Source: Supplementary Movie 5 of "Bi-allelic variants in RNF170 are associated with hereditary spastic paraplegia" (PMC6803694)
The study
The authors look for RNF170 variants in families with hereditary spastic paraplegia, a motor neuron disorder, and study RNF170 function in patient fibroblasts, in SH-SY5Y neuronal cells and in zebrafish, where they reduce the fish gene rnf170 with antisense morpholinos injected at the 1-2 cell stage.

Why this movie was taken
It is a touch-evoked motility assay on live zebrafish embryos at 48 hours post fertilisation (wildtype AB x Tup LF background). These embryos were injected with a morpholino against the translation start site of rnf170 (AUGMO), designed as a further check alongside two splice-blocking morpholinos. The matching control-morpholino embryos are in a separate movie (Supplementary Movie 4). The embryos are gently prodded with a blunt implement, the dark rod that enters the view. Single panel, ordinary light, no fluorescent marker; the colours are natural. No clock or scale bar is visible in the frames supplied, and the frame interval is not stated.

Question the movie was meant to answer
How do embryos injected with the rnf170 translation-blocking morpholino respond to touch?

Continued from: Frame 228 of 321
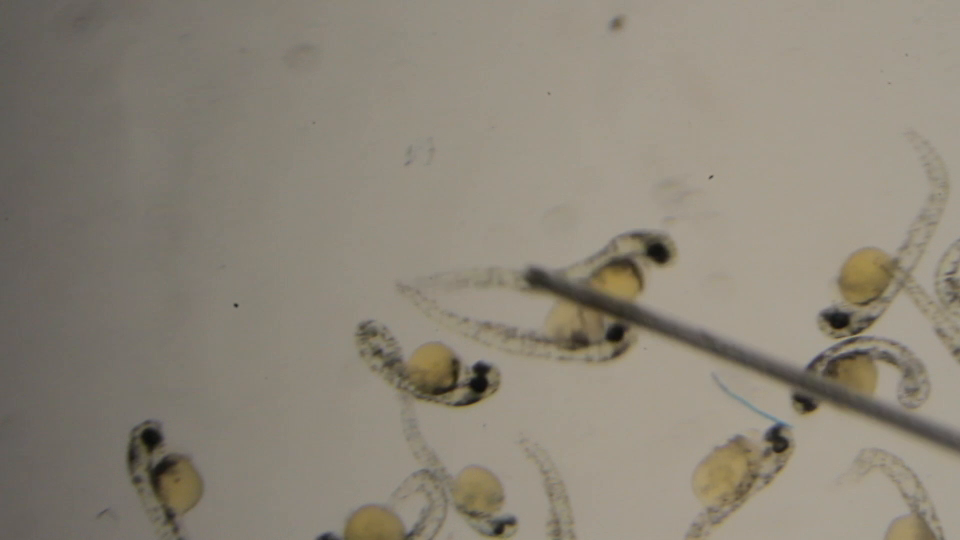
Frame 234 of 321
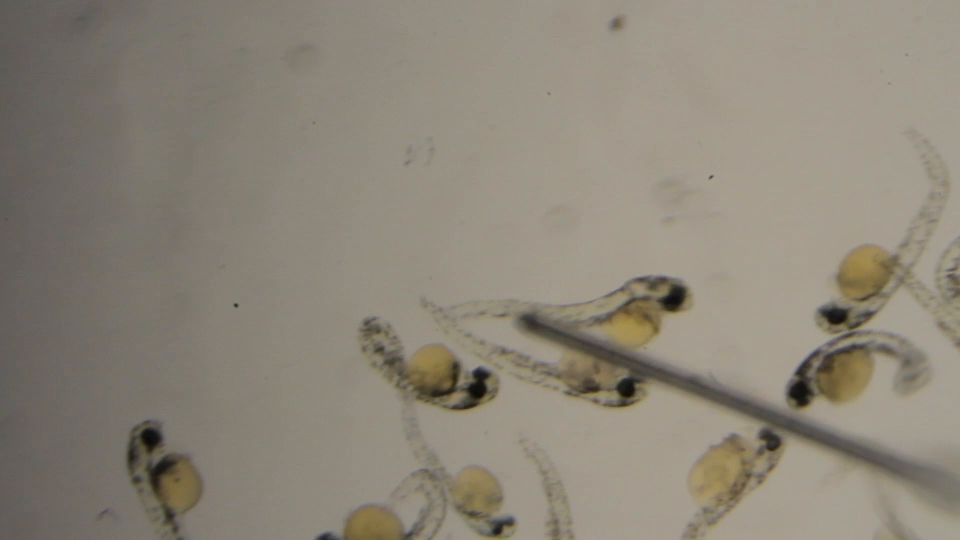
Neither embryo of the yolk-to-yolk pair escapes: the pair is pushed rather than swimming. Both bodies blur at frames 229 and 230 and travel sideways together, in the direction the rod is moving and by a similar distance, led by the back of the far embryo. Muscle-driven swimming should carry a fish headfirst with its tail beating, but here there is almost no forward gain, both animals keep their outlines, and their tails stay close together. The far embryo rolls to show both eyes by frame 231, probably turned by the shove. Siblings elsewhere stay put, so this is not dish drift.

The push makes contact with the pair much more certain, although it could have reached one embryo through the other. Once it ends, both lie almost still through frame 234, with no visible delayed bout. Rohon-Beard endings were probably stimulated, so sensory drive, spinal relay or muscle output may be weak in these two, or tired by repeated handling. A small contraction hidden in the blur cannot be excluded.

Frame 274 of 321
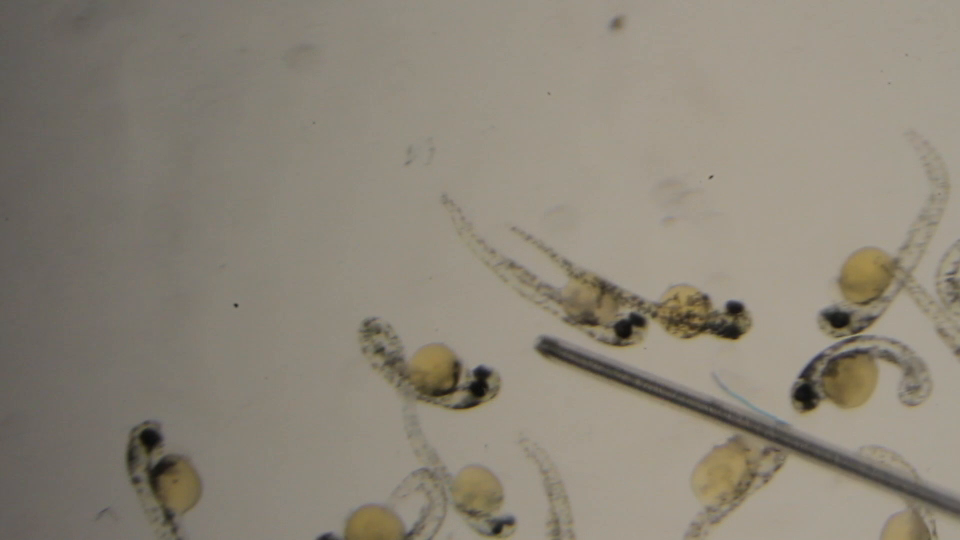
The arched embryo of the pair now fires a real swimming bout that barely moves it. The rod tip slides over its trunk and yolk up to about frame 238, so this bout probably answers that last touch. From frame 239 to about 251 its tail and head blur continuously while its siblings stay sharp, and from frame 241 the rod is well clear, so spinal circuits must be driving the trunk muscle. Yet by frame 252 it lies still only about one yolk diameter farther headfirst. At least this animal's touch pathway therefore works, and for as long as a sustained bout; what fails is the conversion of tail beats into travel.

It ends back-up, showing both eyes, with the trunk looking nearly straight. That view hides the dorsoventral bend it showed while lying on its side, so body shape may still waste its thrust. Weak or poorly coordinated contractions, or poor balance, are other possible causes.

The paler embryo stays still until the rod returns. It blurs at frames 265 and 267 beside the shaft and ends displaced sideways, away from the rod, with no forward gain, while its neighbour's tail shifts too. Pushing explains this best, although a brief contraction could be hidden in the blur. No swim is evident by frame 274.

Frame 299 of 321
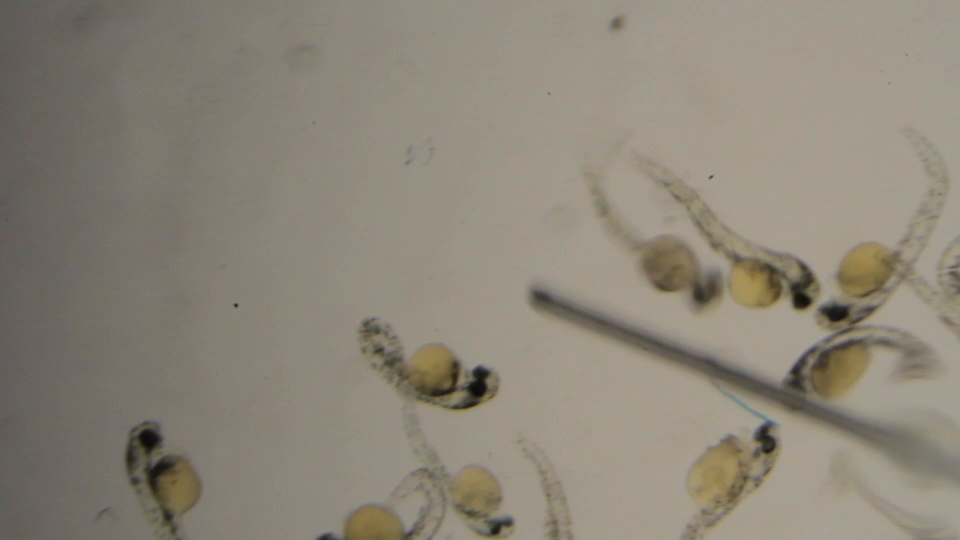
Both embryos of the pair answer the rod with short motor bursts, and neither escapes. Passes of the rod up to frame 290 leave them almost where they began. The rod starts to shove them at frames 291 and 292. Then at frame 293 both bodies blur strongly, the arched embryo's head smearing across several positions and the paler one jumping about half a yolk diameter, while the rod tip hardly moves. Pushing cannot easily explain that, so trunk muscle is probably contracting in both.

The arched embryo is quiet again by about frame 295. The paler one keeps beating: between frames 296 and 297 its head swings from pointing across the shaft to pointing along it, and its tail is still blurred at frame 299 beside a sharp sibling. This animal, which had been hard to rouse, can therefore drive several alternating strokes. Each gains only a little over one yolk diameter, partly from the push.

The arched embryo rolls from showing both eyes onto its side, with its head bent down over the yolk and its back dipping behind it, a curve hidden while it lay back-up. A third embryo, arched beneath the shaft, blurs its tail at frame 299; contraction, contact or lensing remain possible.

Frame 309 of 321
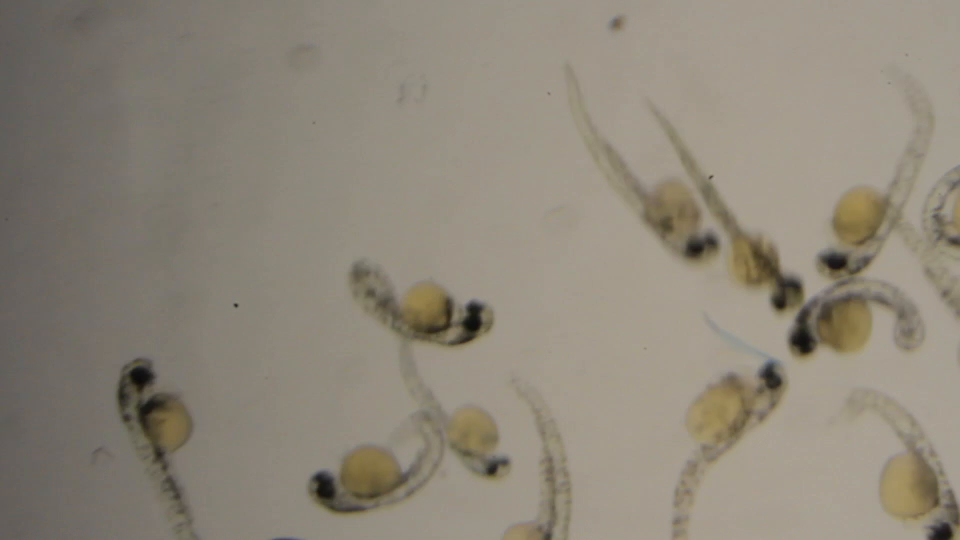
The arched embryo leading the pair fires its own motor bout as the rod withdraws, and it turns more than it travels. Its tail begins to blur at frame 300, and head, trunk and tail blur most at frame 302, while the sibling beside it is sharp and the rod tip stays clear of it. By frame 304 its heading has swung by roughly 35 degrees, and by frame 305 it lies still. Its yolk has shifted by only about a third of its own diameter, its head by a little under one. Trunk muscle driven by spinal circuits is the best explanation, so motor output exists here but is brief, or poorly converted into travel.

It also rolls from lying on its side to showing both eyes, and its trunk now looks straight, consistent with a mainly dorsoventral bend hidden from above. Poor balance may contribute to the rolling.

The paler embryo is already still by frame 300, so its bout ended quickly. The arched embryo beneath the shaft shows a yolk that swells into a ring and then recovers, making lensing the likelier cause of its earlier tail blur; its hooked tail persists. The group's final shift is passive.

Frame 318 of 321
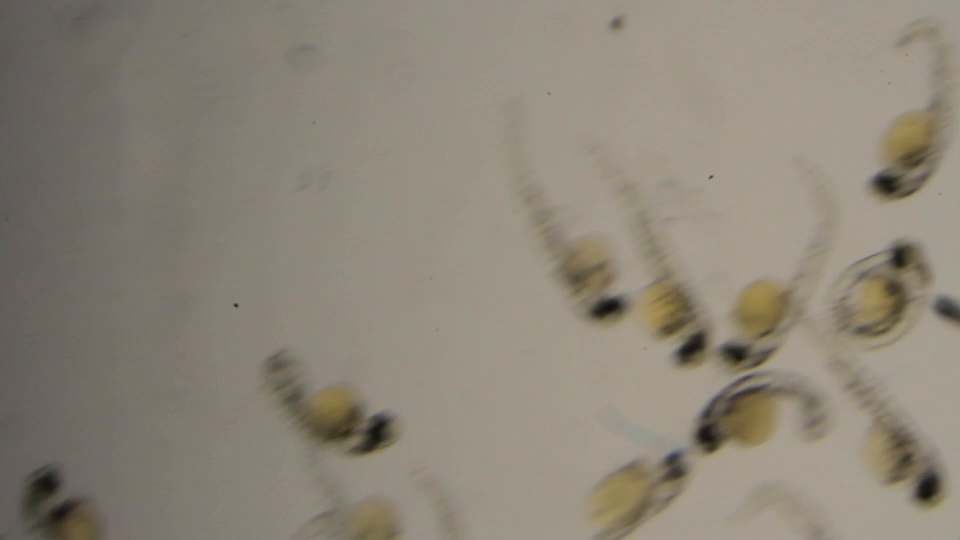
No embryo swims in this interval. The dish is being moved to bring new animals toward the rod, so most embryos are carried the same way with their hooked or arched bodies unchanged, again fitting fixed axial bends.

The pair that last moved behaves slightly differently: both slip back together by roughly half a yolk diameter relative to their neighbours, mostly by frame 313. They move tail-first, side by side, with no tail beating, so water flow over two loosely resting animals is a better explanation than muscle. No further bout follows their last one.

An embryo until now cut off by the edge of the view comes in with its trunk and tail wrapped almost completely round its yolk. If the body is free, this is among the most severe curvature here and would turn contraction into coiling rather than forward thrust. A smooth, clear outline surrounds it, however, so it could instead be an unhatched embryo folded normally inside its chorion. The rod tip now nears it but does not touch it, so its stillness says nothing yet about touch sensing.

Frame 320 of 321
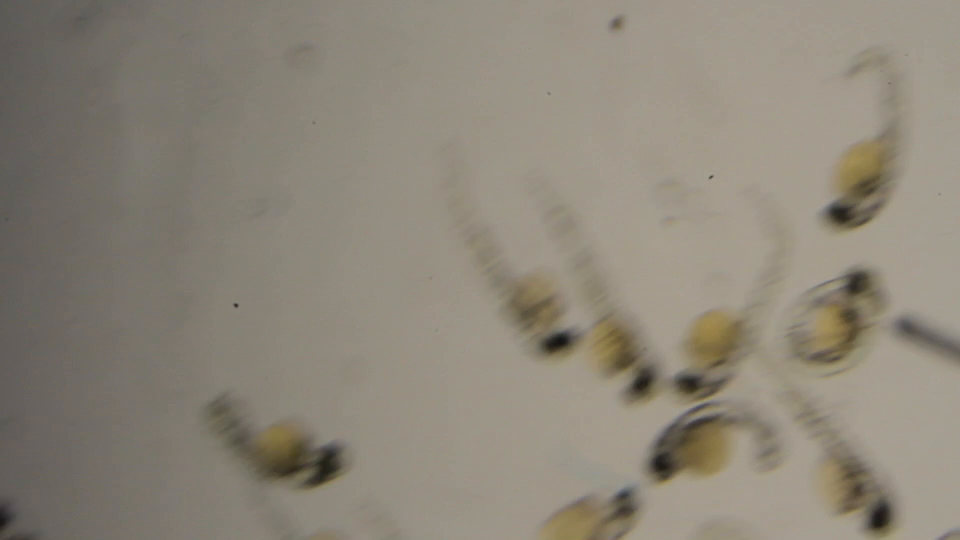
No embryo swims here. The whole group is carried the same way by nearly the same distance with every posture kept, so the dish is still being moved and trunk muscle is not at work. The rod travels with them and stays just clear of the tightly curled embryo, whose touch response therefore remains untested.

The thin, clear outline around that animal could be tail fin fold on a severely bent body, or a chorion holding a normally folded, unhatched embryo. Its head reaches the outline's edge, which leans toward a curled tail without settling it.

Across the movie, some of these embryos swim away from touch, so the touch circuit is not abolished. Others show brief bouts that gain little distance, or no clear escape, often alongside bent bodies. Impaired motor circuits and altered body mechanics could both contribute. Attributing either to rnf170 loss needs the control-morpholino embryos.

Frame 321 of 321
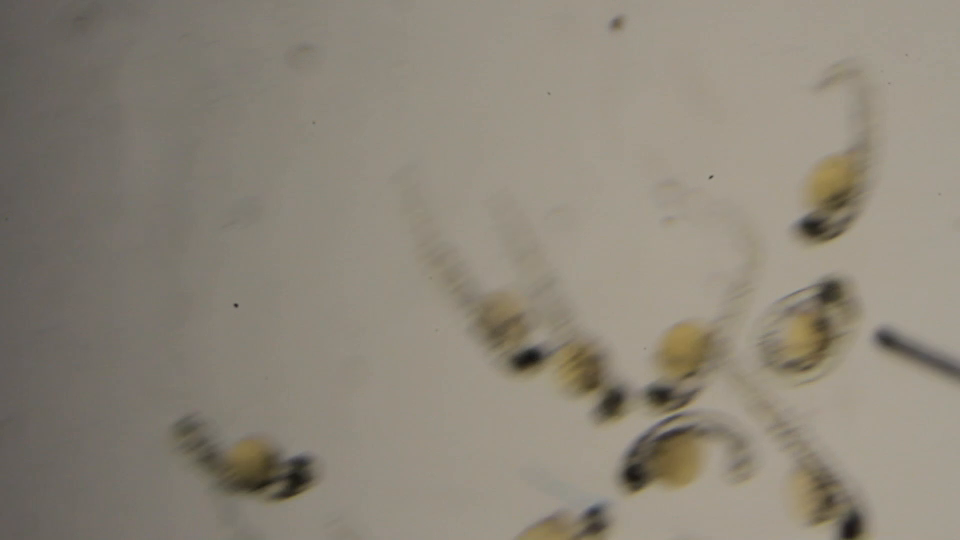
No embryo responds in this last step. The hooked, arched and straight animals are all carried by nearly the same distance with posture and spacing kept, so trunk muscle is not moving them. The rod shifts along with them and still does not touch the tightly curled embryo. The movie therefore ends with that animal's touch response untested, and it should not be counted as a failure. The thin outline travels with its body unchanged, which fits either a chorion or tail fin fold and leaves open whether the embryo is malformed or simply unhatched.

The lack of movement adds nothing to the motility result. The bent bodies again keep their shape while passively carried, as expected of fixed axial curvature, so body mechanics remain a possible reason, beside weak motor output, for the short bouts seen earlier.

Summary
In wild-type fish, skin sensory neurons detect touch and drive hindbrain and spinal circuits, and motor neurons then contract the trunk muscle in a bend and swimming strokes. These two-day-old embryos, injected with the rnf170 translation blocker, kept parts of that chain working, but unevenly. A fairly straight embryo swam out of view after a prod (frames 13-25). A cluster was then disturbed: one sibling swam more than a body length by frame 53, and the prodded one looped almost full circle toward its yolk side until about frame 84. Responses seen later were weaker. One embryo probably twitched and was then dragged (110-116). A straight one was pushed without swimming (158-168). An arched one probably gave a single burst at frame 183 and was then pushed. Handled together, these last two fired bouts that went almost nowhere: the straight one at 215-217 and 293-299, the arched one at 239-251 and 300-304. Most bodies kept their bends during passive transport, favouring fixed curvature, although the arched animal's profile changed at frame 212.

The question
The movie answers it partly. The touch response is variable: some embryos clearly swim, while others answer late, or only after repeated handling, and travel from a third of a yolk diameter to a little over one. The touch-to-muscle pathway is therefore not abolished; in at least two animals the motor output is real but poorly converted into travel. In the control-morpholino movie (Supplementary Movie 4), straight-bodied embryos left the view within about two to five frames of starting to move, against about a dozen for the best escape here, and many here never left. This supports weaker responses in the injected embryos, provided frame rate and magnification match, which is not stated. Some trials cannot be scored because contact was uncertain, and the last curled embryo was never touched. Whether rnf170 loss itself is the cause needs rescue data.

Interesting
First, the loop toward the yolk side (frames 53-84) suggests that a bent axis steers swimming. The yolk stays in profile through much of the turn, so left-right motor bias would bend the body mostly out of the viewing plane, which favours body shape; confidence is moderate. High-speed filming from two angles, relating curvature to path, would test this.

Second, the arched embryo beats for about a dozen frames yet travels one yolk diameter, and it rolls between lying on its side and showing both eyes (183-192, 239-254, 293-305). Weak or poorly coordinated contraction, its bent body, or poor balance could explain it, but handling and immature posture at this age also could. Confidence is low. Motor neuron recordings, muscle birefringence and otolith checks in rested embryos would separate these.

Third, siblings range from nearly straight to hooked, whereas the embryos in the control movie are all straight. The variation is clear, though viewing angle hides some bends, as in two animals that looked straight from above. Its cause could be uneven knockdown, morpholino toxicity or developmental delay. Dose series, p53 checks, mRNA rescue and rnf170 mutants would test this.

